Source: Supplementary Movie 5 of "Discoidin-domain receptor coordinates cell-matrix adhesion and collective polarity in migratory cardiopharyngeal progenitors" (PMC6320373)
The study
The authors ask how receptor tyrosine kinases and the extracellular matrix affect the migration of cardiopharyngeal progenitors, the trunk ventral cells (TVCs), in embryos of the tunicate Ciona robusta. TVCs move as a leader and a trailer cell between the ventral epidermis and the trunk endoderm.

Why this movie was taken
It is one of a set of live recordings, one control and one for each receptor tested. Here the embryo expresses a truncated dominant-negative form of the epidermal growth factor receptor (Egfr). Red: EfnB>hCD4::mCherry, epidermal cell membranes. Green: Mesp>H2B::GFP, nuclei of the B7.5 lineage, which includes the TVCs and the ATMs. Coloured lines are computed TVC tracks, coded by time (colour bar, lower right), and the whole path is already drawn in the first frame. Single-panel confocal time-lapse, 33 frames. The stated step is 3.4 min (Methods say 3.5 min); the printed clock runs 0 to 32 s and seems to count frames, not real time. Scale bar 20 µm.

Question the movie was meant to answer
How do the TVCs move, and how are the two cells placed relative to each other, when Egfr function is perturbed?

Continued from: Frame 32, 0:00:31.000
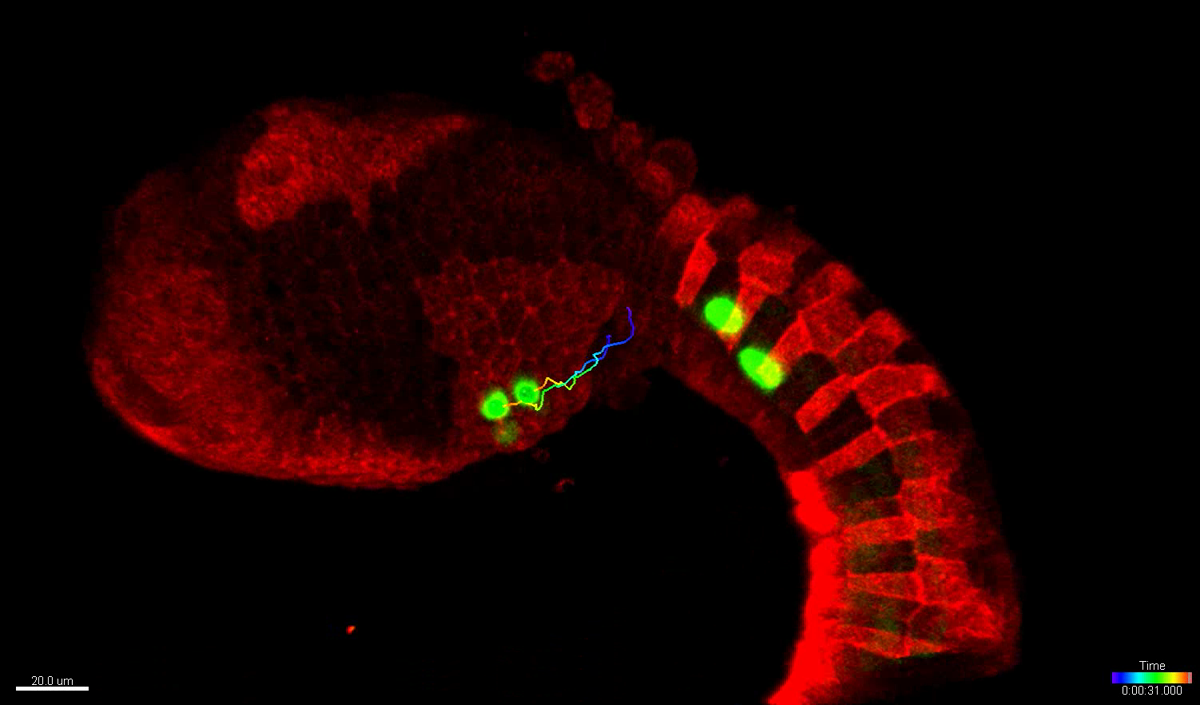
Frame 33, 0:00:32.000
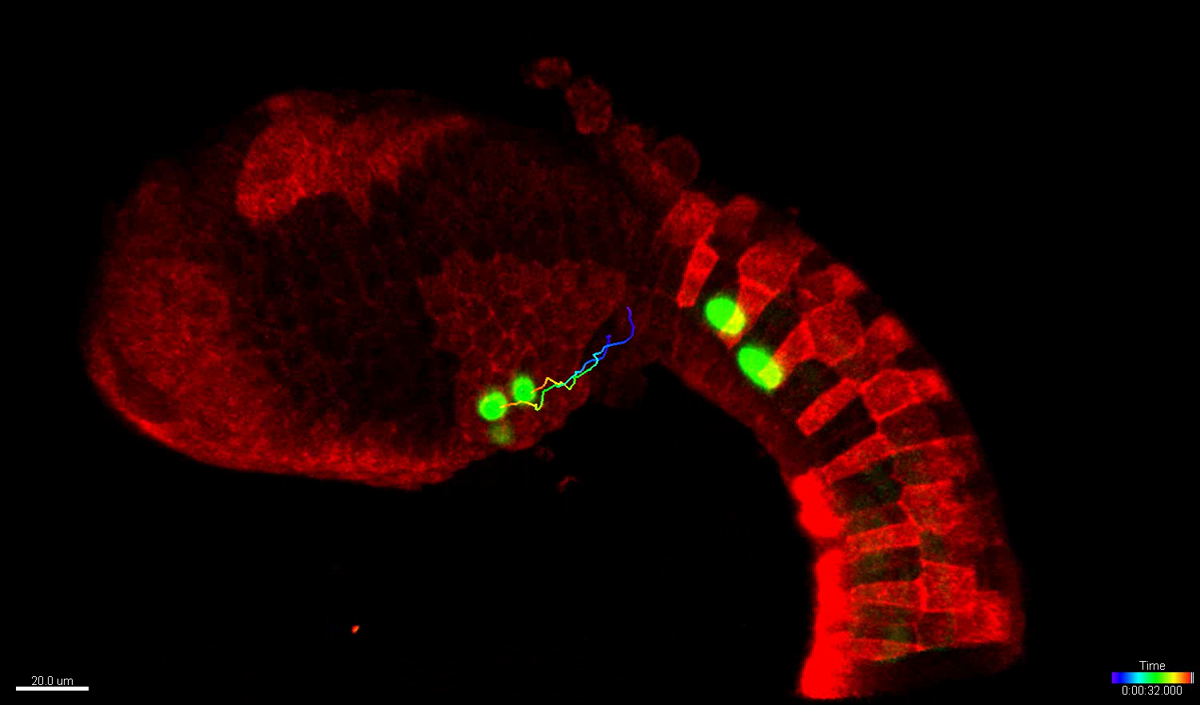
The TVC pair ends the movie still in file, with almost no change in this single step of about 3.4 min. Leader and trailer nuclei each move only about 1 µm forward, and the deeper, dimmer nucleus shifts similarly. The front of the trunk advances by about the same amount, so active crawling cannot be separated from tissue movement here. The pair stays 9-10 µm apart at nearly the same angle.

Over the whole recording, each TVC nucleus ends roughly 37 µm from its start after about 110 min, averaging about 0.3 µm/min, part of it passive. The original front cell never loses its place, and the tilts in between recover. In this embryo, truncated Egfr therefore does not abolish directed migration or leader-trailer order. Subtler effects on alignment or speed need the control and more embryos, and residual Egfr activity remains possible.

The ATMs hold still at the tail base while the distal tail opens another 2-3 µm, probably by continued straightening.

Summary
Two TVCs leave their sister ATMs at the trunk-tail boundary and travel forward and ventrally under the trunk epidermis while truncated Egfr is expressed. They start obliquely arranged, about 9 µm apart at clock 0. By clock 8 (about 27 min) they follow one another along an oblique path, and the trailer has reached the place the leader left. Around clock 8-12 they nearly stall relative to the epidermis, then resume; between clock 12 and 24 (41-82 min) small changes in spacing hint that leader and trailer partly alternate. From clock 26 (about 88 min) they advance mostly together, reaching roughly 37 µm from their starts by clock 32 (about 109 min). Trunk movement shifts the cells in some intervals, but the epidermis over them ends only about 4 µm forward and several micrometres dorsal of its start, so most of the displacement is probably active crawling. The ATMs stay at the tail base and shift tailward. Meanwhile the tail lengthens, its epidermal cells rearrange, and it curls and then opens, which probably reflects axial elongation together with rolling of the embryo; tails of wild-type Ciona also curl and later uncurl as they extend (PMC1934933).

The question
The movie answers partly. In this embryo the TVCs still migrate forward and ventrally as a pair, and the cell in front at the start remains in front, as in unperturbed embryos, where TVCs keep their leader and trailer positions (PMC8700272). Clocks 0 and 8 show the file forming; clocks 20, 27 and 32 show it maintained, with nuclei usually 7-10 µm apart. The line between them swings to and fro: about 60° to the trunk's long axis at the start, below 30° by clock 4, about 45° at clock 8-9 (then parallel to the direction of travel), 25-30° at clock 12-20, about 40° at clock 24-27 and 20-26° at the end, so no lasting loss of alignment is evident. Averaged over the movie, each nucleus is displaced about 0.3 µm/min. In the study's control recording the TVCs move about 37-39 µm in roughly 120 min, also about 0.3 µm/min, 7-12 µm apart and with their order kept, so this embryo shows no obvious defect in speed or order. The control embryo is viewed at a different tilt, so angles cannot be compared directly. A milder effect on speed, alignment or persistence needs more embryos of each kind, and the degree of Egfr inhibition is unknown.

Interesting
First, lateral tail epidermal cells change from bands of labelled cells (0, 8) to alternating labelled and unlabelled wedges (20), then more rectangular cells (32). This probably reflects intercalation into the longitudinal rows known from the ascidian tail epidermis (PMC10986139); confidence is moderate because the embryo rolls. Whole-tail three-dimensional tracking, with and without truncated Egfr, would test it.

Second, the two ATM nuclei spread from about 11 to 17 µm apart and become oval. The spreading comes in two bursts, to about 15 µm by clock 5 and again at clock 27-30 as the tail opens. They may be stretched by tail elongation or begin muscle differentiation; in other work Ciona tail muscle cells elongate without changing neighbours as the tail extends (PMC1934933). ATM nuclei also become oval and line up along the tail in the control, so Egfr perturbation need not be involved. A membrane marker, muscle reporter and blocked notochord extension would separate the causes.

Third, rounded, labelled cells on the dorsal trunk abruptly come to project as a chain at clock 18 and remain there. They are probably loosely attached or shed epidermal cells, perhaps from damage or weakened adhesion. No such chain is seen in the control recording, but with one embryo each I am unsure whether Egfr perturbation contributes. Counting them in more embryos and staining for junctions and cell death would help.

